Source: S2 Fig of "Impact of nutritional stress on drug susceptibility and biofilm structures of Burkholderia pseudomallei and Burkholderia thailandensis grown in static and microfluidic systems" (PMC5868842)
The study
The authors grow biofilms of two related bacteria in full-strength or 10-fold diluted medium (MVBM, modified Vogel and Bonner's medium), with or without four antibiotics, and examine drug susceptibility, biofilm amount and biofilm structure under static and flow conditions.

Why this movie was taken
To follow over time what ceftazidime (CAZ, a cell-wall-targeting antibiotic) does to B. thailandensis E264 in a BioFlux microfluidic channel. Bacteria adhered without flow for 2 h, then fresh medium flowed for 6 h; from 8 h to 24 h, full-strength MVBM with CAZ at 16 times the minimum inhibitory concentration flowed through at 0.5 dyn/cm2, 37 °C. Companion movies show no drug and diluted medium. Single-panel bright-field, 200× magnification, no fluorescent marker. One image every 10 min; the printed clock (hours:minutes) runs from 08:00 to 24:00. No scale bar is visible in the first and last frames.

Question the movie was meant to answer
Do the shape of the bacteria and the appearance of the biofilm change during ceftazidime exposure under flow, and if so when and how?

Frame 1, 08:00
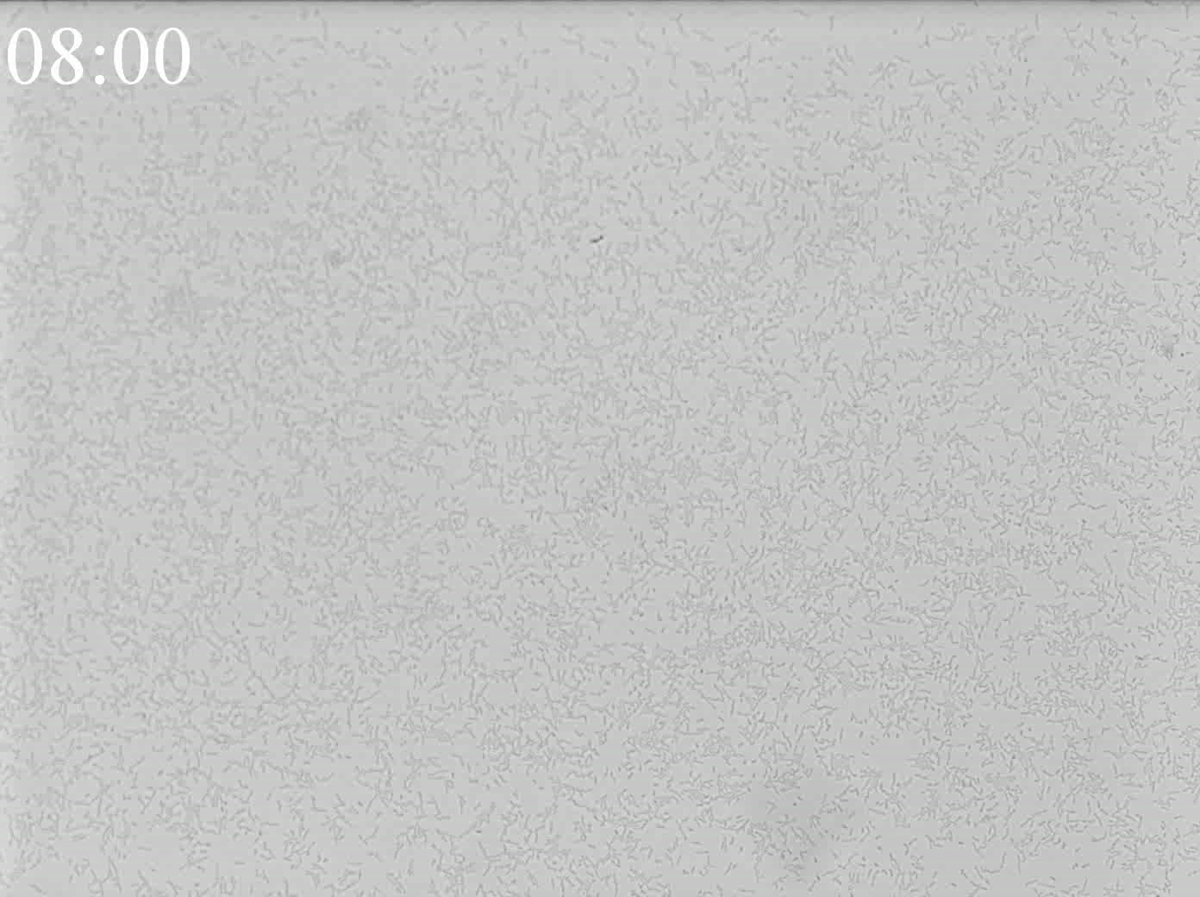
Burkholderia thailandensis, a Gram-negative rod, is building an early biofilm on the wall of a flow channel, and at 08:00 it is still essentially a thin layer of attached cells. After 2 h of adhesion and 6 h of fresh medium, short rods cover much of the surface in all orientations. Some touch end to end in short strings, probably sisters from recent divisions, but bare surface remains between them and no thick microcolonies are visible. Any matrix would be hard to see here, since contrast comes only from the cells' refraction of light.

Each rod normally elongates by inserting new peptidoglycan along its side wall, then builds a septum and splits. Penicillin-binding proteins crosslink that wall, and PBP3 is dedicated to the septum. In other work, ceftazidime binds PBP3 most readily, so cells keep elongating without dividing and form filaments; higher doses can also disable other wall enzymes and cause bulging or lysis. The experiment asks which outcome prevails at 16 times the MIC, while flow renews drug and nutrients and can carry away loosened cells.

The predominantly short rods show no widespread filamentation or swelling, so this frame serves as the baseline as drug exposure begins.

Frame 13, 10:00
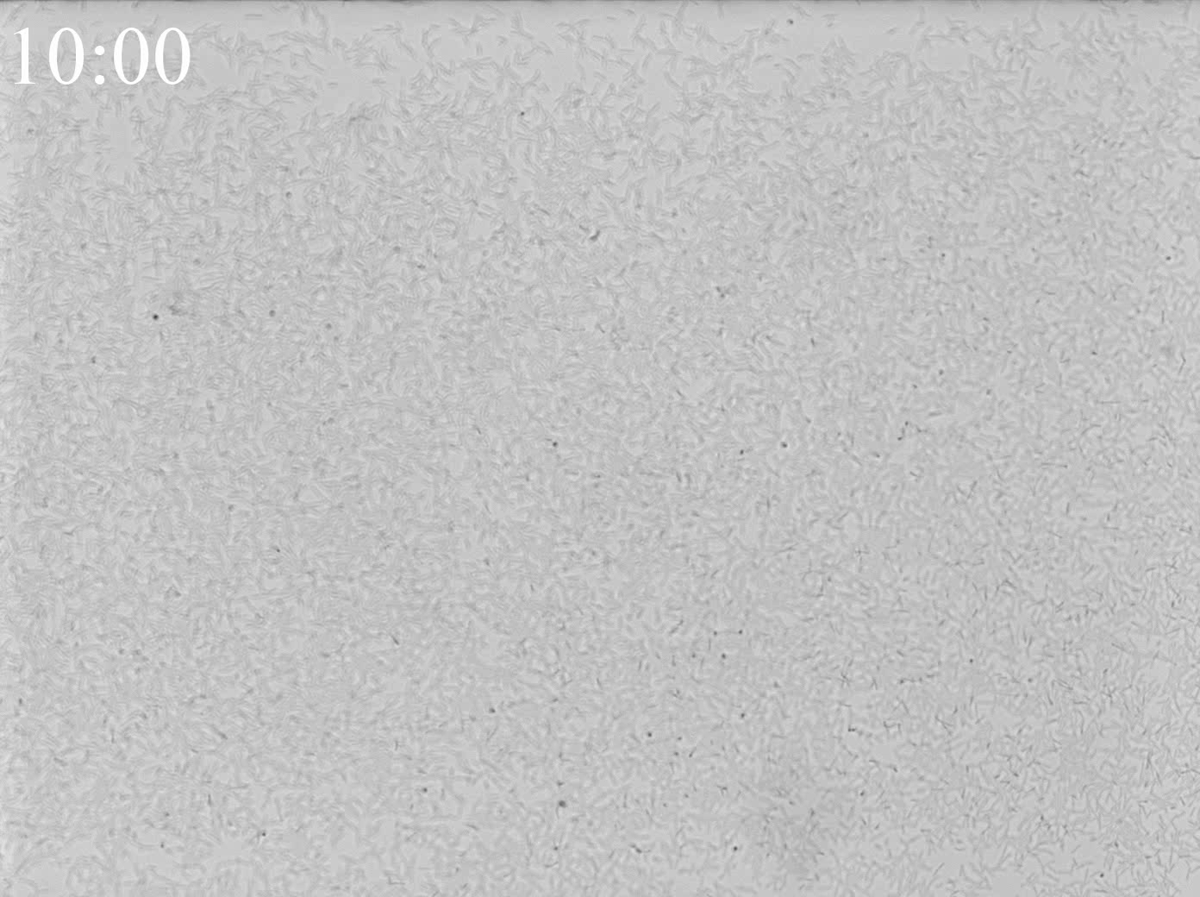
The biofilm keeps gaining biomass through its first two hours in ceftazidime, mainly because the attached cells are elongating. Near the channel edge, where cells are sparse enough to tell apart, many rods are clearly longer than at 08:00. Elsewhere they have closed most of the gaps into a nearly continuous mat. This fits the PBP3 block: side-wall synthesis and metabolism continue while septation fails. Some early divisions could also have contributed, and softer focus after 08:00 makes cell width unreliable, so I would not claim swelling.

From about 09:00–09:20, a few compact dark bodies appear among the rods, becoming more numerous by 10:00, along with some sharply dark short rods or segments. They could be rounded, wall-damaged cells, or cell ends tilting out of the crowded layer; bright field cannot decide. There is no widespread clearing, so mass lysis or detachment has not begun, even at 16 times the MIC.

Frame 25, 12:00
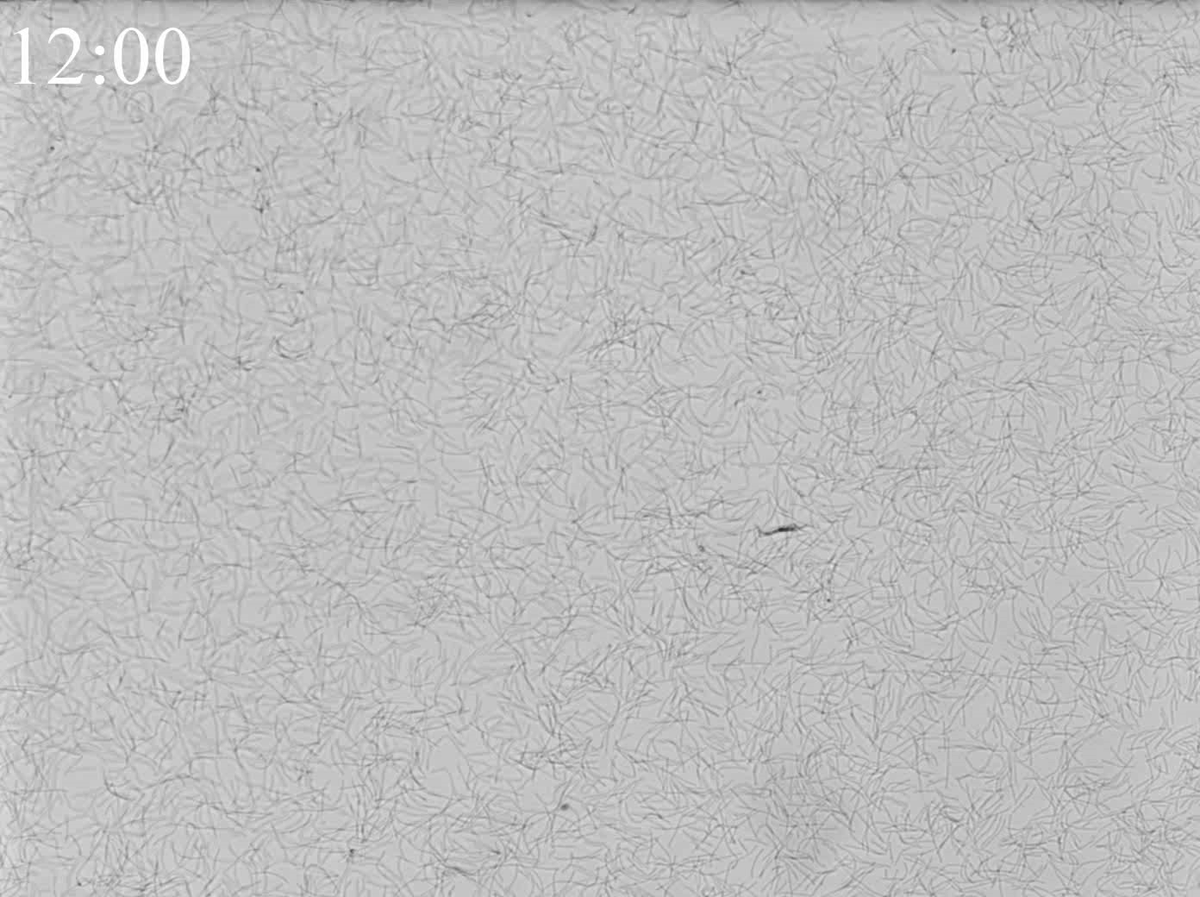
The attached cells have become filaments: growth continues while division is blocked, so each rod extends instead of producing daughters. Lengthening is gradual, with slender, often curved cells obvious across the layer by about 11:00–11:20 and several times the length of the starting rods by 12:00. They cross one another and have filled the formerly sparse channel edge. This strongly supports PBP3 inhibition with side-wall synthesis still working, although bright field cannot exclude unseparated chains. Bulges are not evident, so broader wall failure is not yet visible.

The layer now reads as a looser mesh, with small bare spaces between filaments. They cover only a few percent of the surface and sharpen in a single step at 12:00, when image compression also erases faint texture, so they are not evidence that cells detached or lysed. The filaments remain in many orientations, so flow has not simply combed them downstream. Compact dark spots seldom last: around 11:00–11:30 only about a third recur in the same place ten minutes later, which fits tilted cell ends or passing cells better than accumulating rounded, damaged ones. One dark, frayed bundle appears abruptly at 10:10 and stays. It was probably a clump caught from the flow, and filaments now extend from it.

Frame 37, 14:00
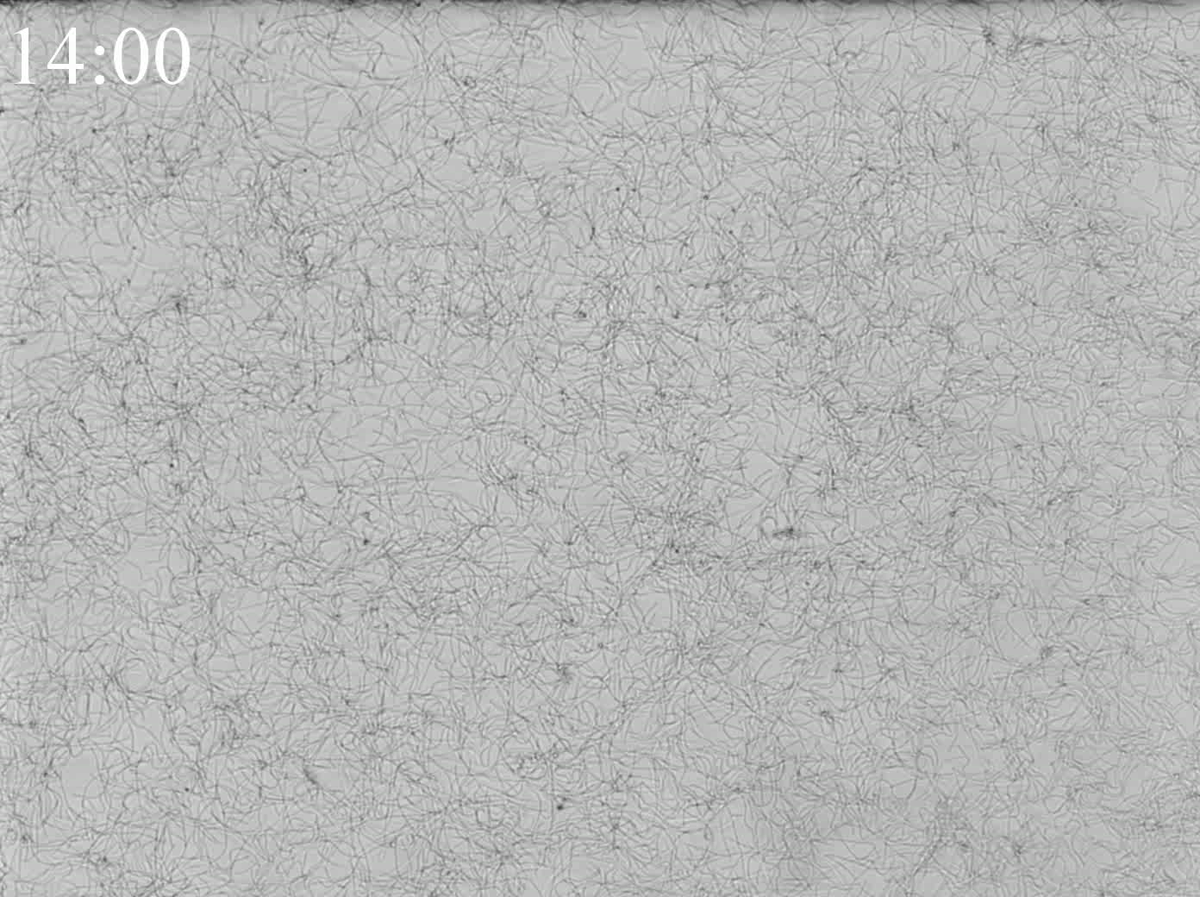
The filaments keep elongating six hours into ceftazidime, so the drug still blocks division without stopping growth. Individual cells now trace long, looping paths, and the population is turning from scattered filaments into an entangled network. Growth is probably spread along each side wall, so a filament held by the surface or its neighbours must bend and slide across others as it lengthens.

Crossings are already gathering into tangles by 12:30; these largely stay in place and thicken through 14:00, while some neighbouring patches remain bare. This uneven thickening suggests mechanical entanglement, perhaps helped by adhesive matrix, which bright field cannot show. The tangles have no common downstream orientation, so flow is not the obvious organiser. The dark bundle that arrived at 10:10 instead loosens from about 13:30 and partly merges into the surrounding mesh.

Small dark spots become more common, many at crossings. They may be overlaps, upturned ends or local wall bulges; widespread swelling is not evident. The bare spaces shrink as filaments cross them, so the mesh is gaining biomass overall.

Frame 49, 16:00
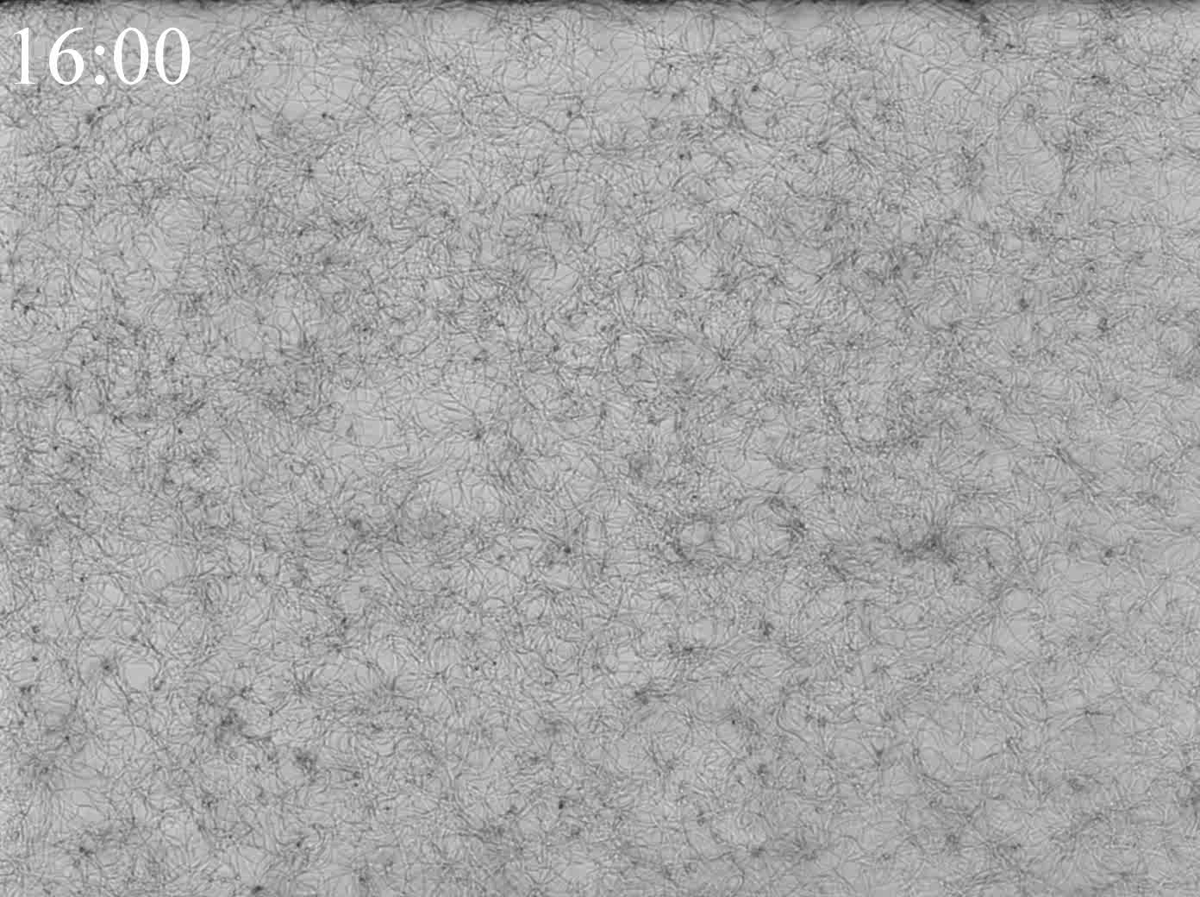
Eight hours into ceftazidime, the filaments are still adding biomass, and the flat network is becoming a thicker, layered mat. Slender cells now cross many of the gaps open at 14:00, including those near the channel edge. A few round openings persist with filaments curving around their rims. Division-blocked cells can increase biomass without increasing cell number, so this growth at 16 times the MIC need not mean resistance.

Thickening is modest until about 15:00, then clearer from 15:20, when compact knots with radiating filaments appear and mostly enlarge in place. Lengthening filaments probably buckle and pile up where neighbours or the surface hold them. Blurred strands around the knots suggest that some rise above the focal plane. Light passing through the layer falls by about 9% over these two hours, mostly after 15:00. A drug-free companion channel also darkens as its biofilm thickens while light just outside it changes little, so the darkening here is probably the mat scattering light rather than a fading lamp.

Many small dark spots present at 14:40 have faded or moved by 15:00, favouring overlaps or upturned ends over lasting wall bulges. Neither widespread lysis nor mat detachment is visible.

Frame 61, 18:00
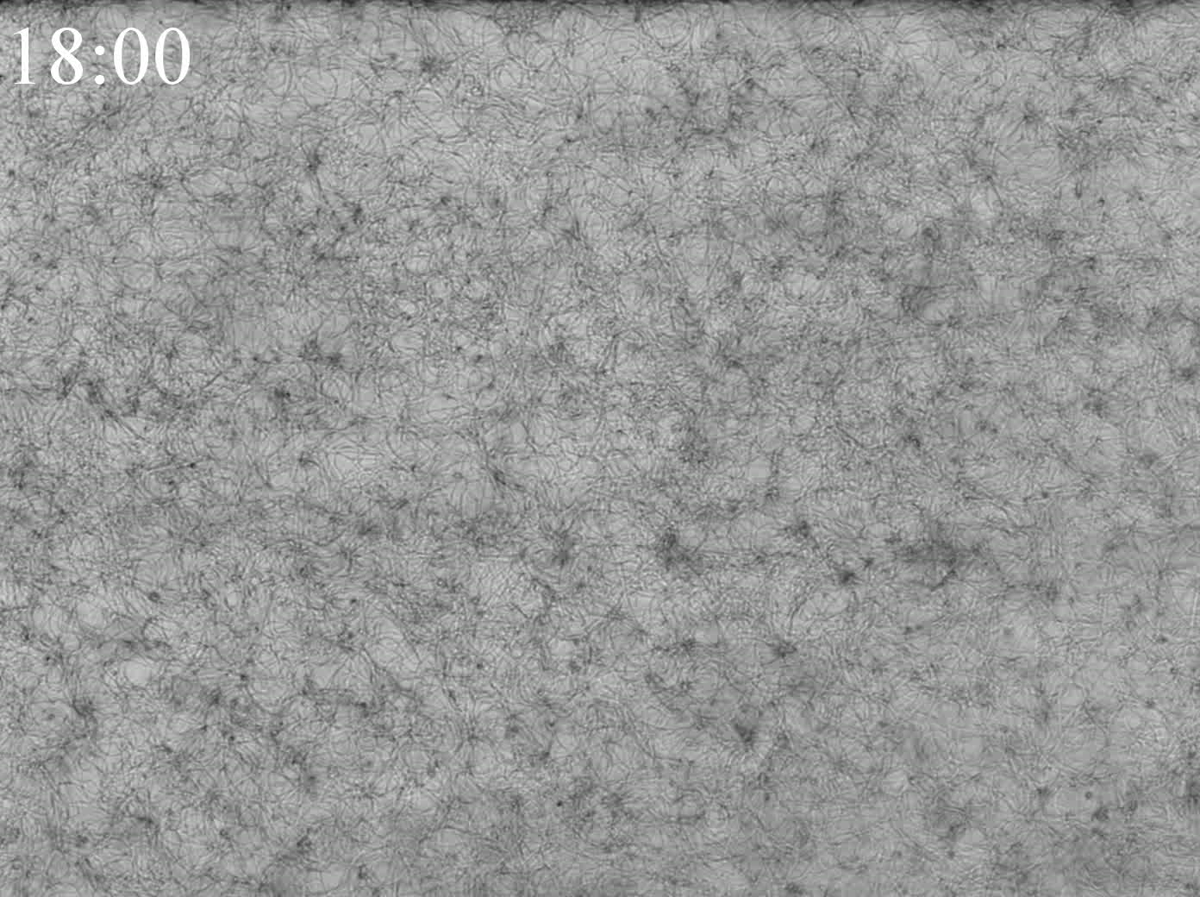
Ten hours into ceftazidime, the filament mat is still thickening, but the added biomass is increasingly concentrated in knots rather than spread evenly. Filaments converge on these knots like spokes. Several knots already present at 16:00 stay in place and become denser, most clearly from about 17:00, while others appear between them. This gradual growth in place fits local buckling and entanglement of lengthening cells better than the capture of clumps drifting in from upstream. Matrix or DNA released by a few dying cells could also help bind them, but neither can be seen here.

Blurred density around the knots suggests strands stacked above the focal plane, and light passing through the layer falls by about another 9%, which fits a mat still gaining scattering material. Overlap now makes whole filaments hard to trace, so continued elongation is inferred from the denser mat rather than measured cell by cell. Paler pockets persist between knots without spreading into broad clearings, so neither widespread lysis nor detachment is evident.

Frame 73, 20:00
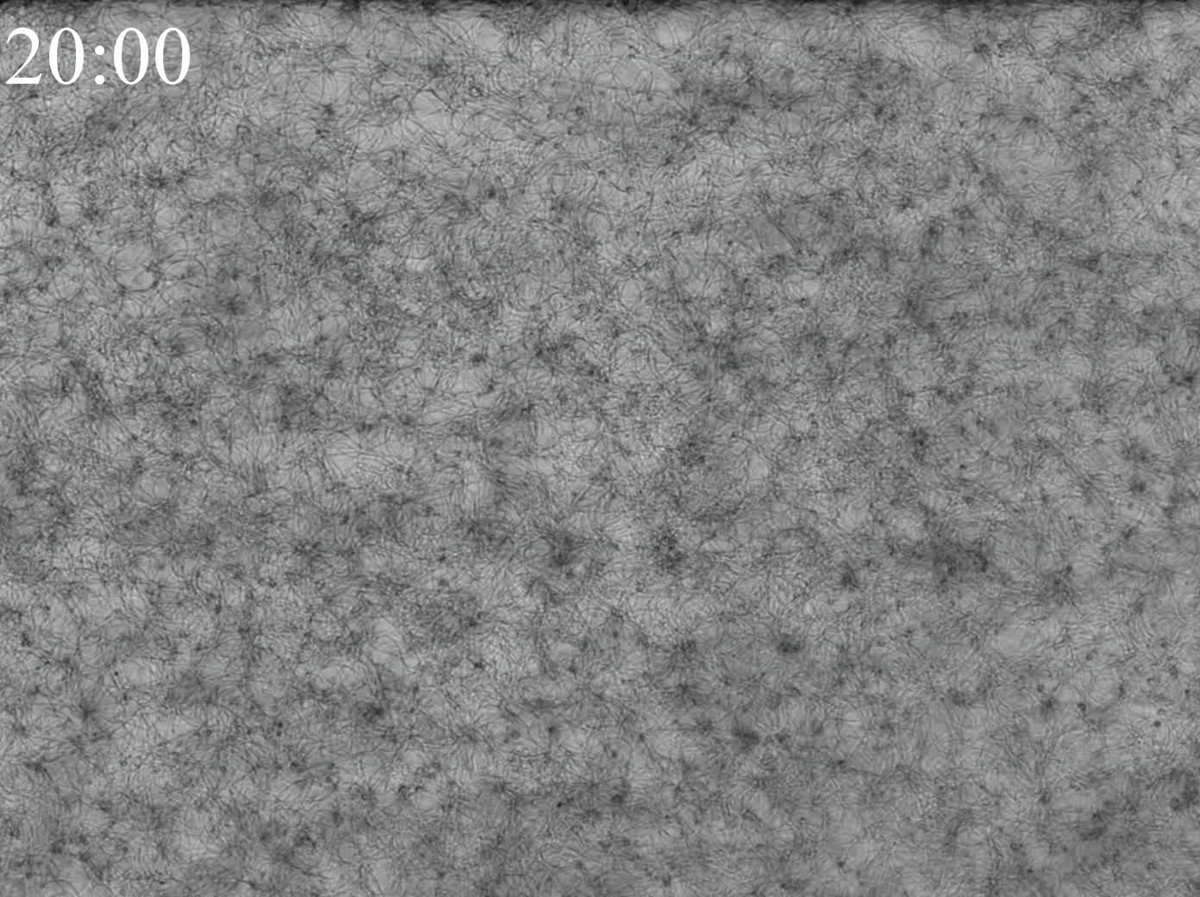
Twelve hours into ceftazidime, the filament mat keeps its knotted architecture while the spaces between knots fill in. The change is gradual, with no sudden growth or loss. Several large knots from 18:00 remain in place, and some broaden or connect with neighbours into diffuse dense patches. One small cluster, already compact by about 18:20, lengthens into an elongated tangle by 20:00, again pointing to local crowding rather than the arrival of a clump. Some knots lose their crisp, spoke-like outline as strands blur over them, so they are probably still rearranging and stacking upward. Light through the layer drops by about 14%, a larger step than in the previous two hours. The mat therefore shows no sign of having stopped thickening, although darkness also depends on how the filaments are stacked and is not a direct measure of mass.

Long, slender filaments remain visible in the paler pockets, without obvious swelling or widespread fragmentation. Most cells therefore seem to retain enough side wall to hold their shape, but this does not show that they are all alive: a dead filament could stay trapped in the mesh. The pockets have not merged into clearings, so flow is not stripping the mat away.

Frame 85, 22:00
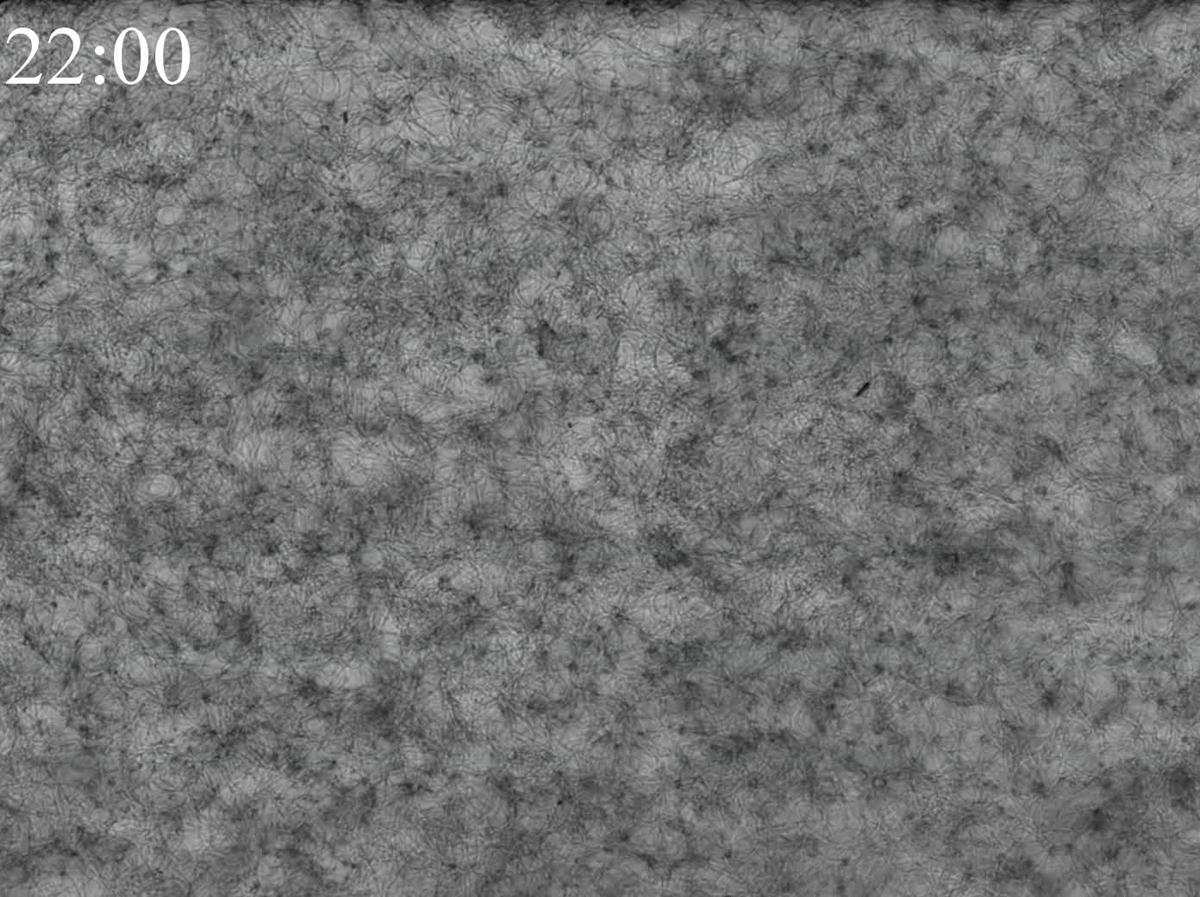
Fourteen hours into ceftazidime, the filament mat is becoming patchier and the first probable crystals form in it. Tangles merge into broader dense areas while small paler pockets persist between them. Some filaments cross and partly fill a few pockets, while others border small oval or round openings that become clearer from about 21:00. Further elongation or bending of existing filaments would probably redistribute them this way, stacking cells in some places and leaving thin cover in others. Local lysis could also keep pockets thin, but no cell is seen bursting. Light through the layer falls by about 12% more, so the mat is probably still thickening overall.

Where filaments can be followed, they remain slender and largely intact, so wall failure is not widespread, and the mat stays attached. A sharp, straight dark body, thicker than the filaments, appears at about 21:30 and lengthens in place. By 22:00 at least four more straight-edged or thin-walled oval bodies are visible far from one another, including a bar near the channel edge that starts at about 21:50. Several rigid bodies growing separately in place fit crystals better than trapped particles or swollen bacteria.

